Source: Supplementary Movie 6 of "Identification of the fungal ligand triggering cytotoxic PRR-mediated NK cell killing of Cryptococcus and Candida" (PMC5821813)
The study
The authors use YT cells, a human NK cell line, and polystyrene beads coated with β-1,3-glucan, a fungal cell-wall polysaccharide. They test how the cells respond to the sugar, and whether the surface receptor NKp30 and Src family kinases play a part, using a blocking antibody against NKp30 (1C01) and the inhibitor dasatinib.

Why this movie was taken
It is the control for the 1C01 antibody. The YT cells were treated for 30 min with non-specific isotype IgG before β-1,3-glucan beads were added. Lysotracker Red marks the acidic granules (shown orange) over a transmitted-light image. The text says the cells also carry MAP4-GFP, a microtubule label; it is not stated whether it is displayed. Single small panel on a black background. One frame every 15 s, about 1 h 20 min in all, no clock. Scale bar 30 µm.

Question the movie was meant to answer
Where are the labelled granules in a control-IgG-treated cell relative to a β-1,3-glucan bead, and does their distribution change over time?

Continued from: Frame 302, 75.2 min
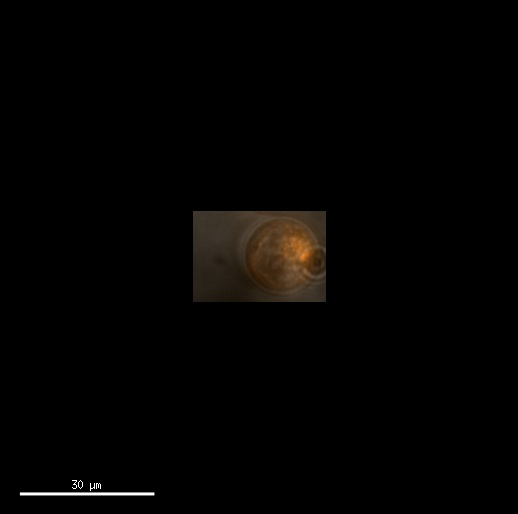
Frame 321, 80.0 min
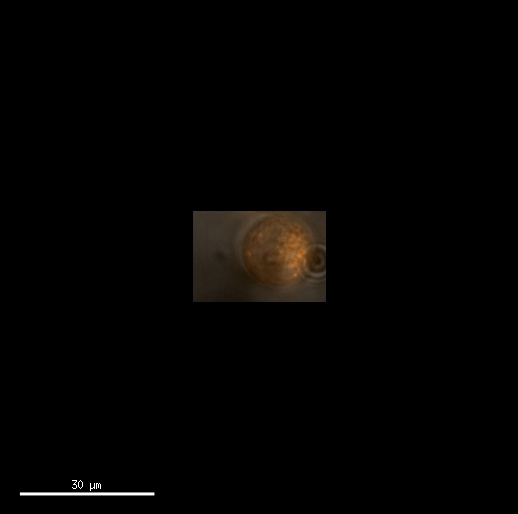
The NK cell first aligns its lytic granules along the bead contact, then ends with them still facing the bead but in a looser pool. At 76.0-76.8 min the Lysotracker-rich cluster spreads into a bright arc along the bead's edge and stays there while the cell slides about 1 µm sideways, supporting an MTOC held near the contact. By 78.5 min the cell backs off about 2 µm from the still bead, and the brightest puncta go with it, leaving little signal at the contact. It partly returns by 79.2 min, and by 80.0 min many puncta line a broad stretch of bead-facing cortex.

The MTOC's capture, or the adhesion itself, is therefore probably reversible, though focus changes contribute to the apparent spreading. A punctum at the opposite pole at 77.5 and 80.0 min shows convergence is incomplete, and the remaining pool argues against bulk secretion.

Over 80 min, this control cell's granules shift from the far side to a fluctuating bias toward β-1,3-glucan, compatible with glucan-driven polarization; NKp30's role cannot be judged without the 1C01 comparison.

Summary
NK cells kill by releasing perforin and granzymes from acidic secretory lysosomes. In other work, activating receptors signal through Src family kinases, dynein gathers the granules at the MTOC, and the MTOC then moves to the target contact. In this control YT cell, the Lysotracker-rich pool starts on the side away from the bead (0.0 min), reaches the flank within about 5 min and mostly stays there until about 23 min. After the cell re-engages the bead at about 24 min, the pool comes round to the bead-facing half by 28-31 min and remains biased that way to the end. It points well to one side at 51-57 and 59-65 min, during and just after a spell from about 43 to 64 min when cell and bead stand roughly 2-4 µm apart. The cell then settles back on the bead, and at 68-77 min the granules lie opposite it and come closest, forming an arc along its edge. The cell backs off about 2 µm at 78.5 min and partly returns, ending with a looser bead-facing pool at 80.0 min. Much of the pool's swinging is shared by the rest of the cell, which rotates with it, so MTOC movement inside the cell is not shown. A faint greener signal within the pool early on, which persists when the Lysotracker signal drops out at 14.0 min, may be MAP4-GFP around the MTOC, but no microtubules are resolved. No bulk secretion is evident.

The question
The movie answers this partly. Distribution clearly changes: granules lie away from the bead at 0.0 min, massed between contact and flank at 32.8 min, behind the bead-facing cortex but separated from the bead at 47.2 min, beside the bead at 75.2-76.8 min, and across the bead-facing half at 80.0 min. The share of pool signal in the bead-facing half rises from about 15% in the first ten minutes to about 95% or more, as a typical value, after 30 min. Polarization is slow, fluctuating and incomplete, with puncta left on distant cortex. The 20.2 min frame is a poor guide, because it is a single out-of-plane view, and 14.0 min because the Lysotracker signal is missing. Focus changes, cropping, overlap in projection and rolling limit precision. In the paper's uncoated-bead movie the granules never settle facing the bead, and in its 1C01 movie they lie by eye on the side away from the beads late on, which supports a glucan- and NKp30-dependent bias. But each is one cell, so chance orientation is not excluded.

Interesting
First, the cell seems to turn as a whole. The unlabelled texture opposite the pool rotates with it, by a little over half as much in an average two-minute window. Facing the bead may therefore depend on rotation of the cell body, driven by the contact or passive, rather than only on an MTOC moving through a still cell. I am fairly sure of the shared rotation, but not of its cause. Three-dimensional imaging of a centrosome marker and a nuclear marker would separate the two.

Second, the cell leaves and re-engages the bead (12-24, 43-64 and 78-80 min), and its two main advances toward polarization, at 24-31 and 65-70 min, follow re-engagement. The granules still face the bead for several minutes after the cell backs off at 43 min, then swing past it. I am fairly sure of the gaps, less so of full detachment, because a thin tether would be missed. A membrane label, actin inhibition and more cells would test whether contact drives the response.

Third, isolated Lysotracker puncta persist on cortex far from the bead, even at 80.0 min. They may be ordinary lysosomes or endosomes, or lytic granules not held at the MTOC. I am confident they recur, but not that they are the same puncta. Perforin or granzyme B co-labelling would identify them, and a CD107a assay would detect small-scale secretion.

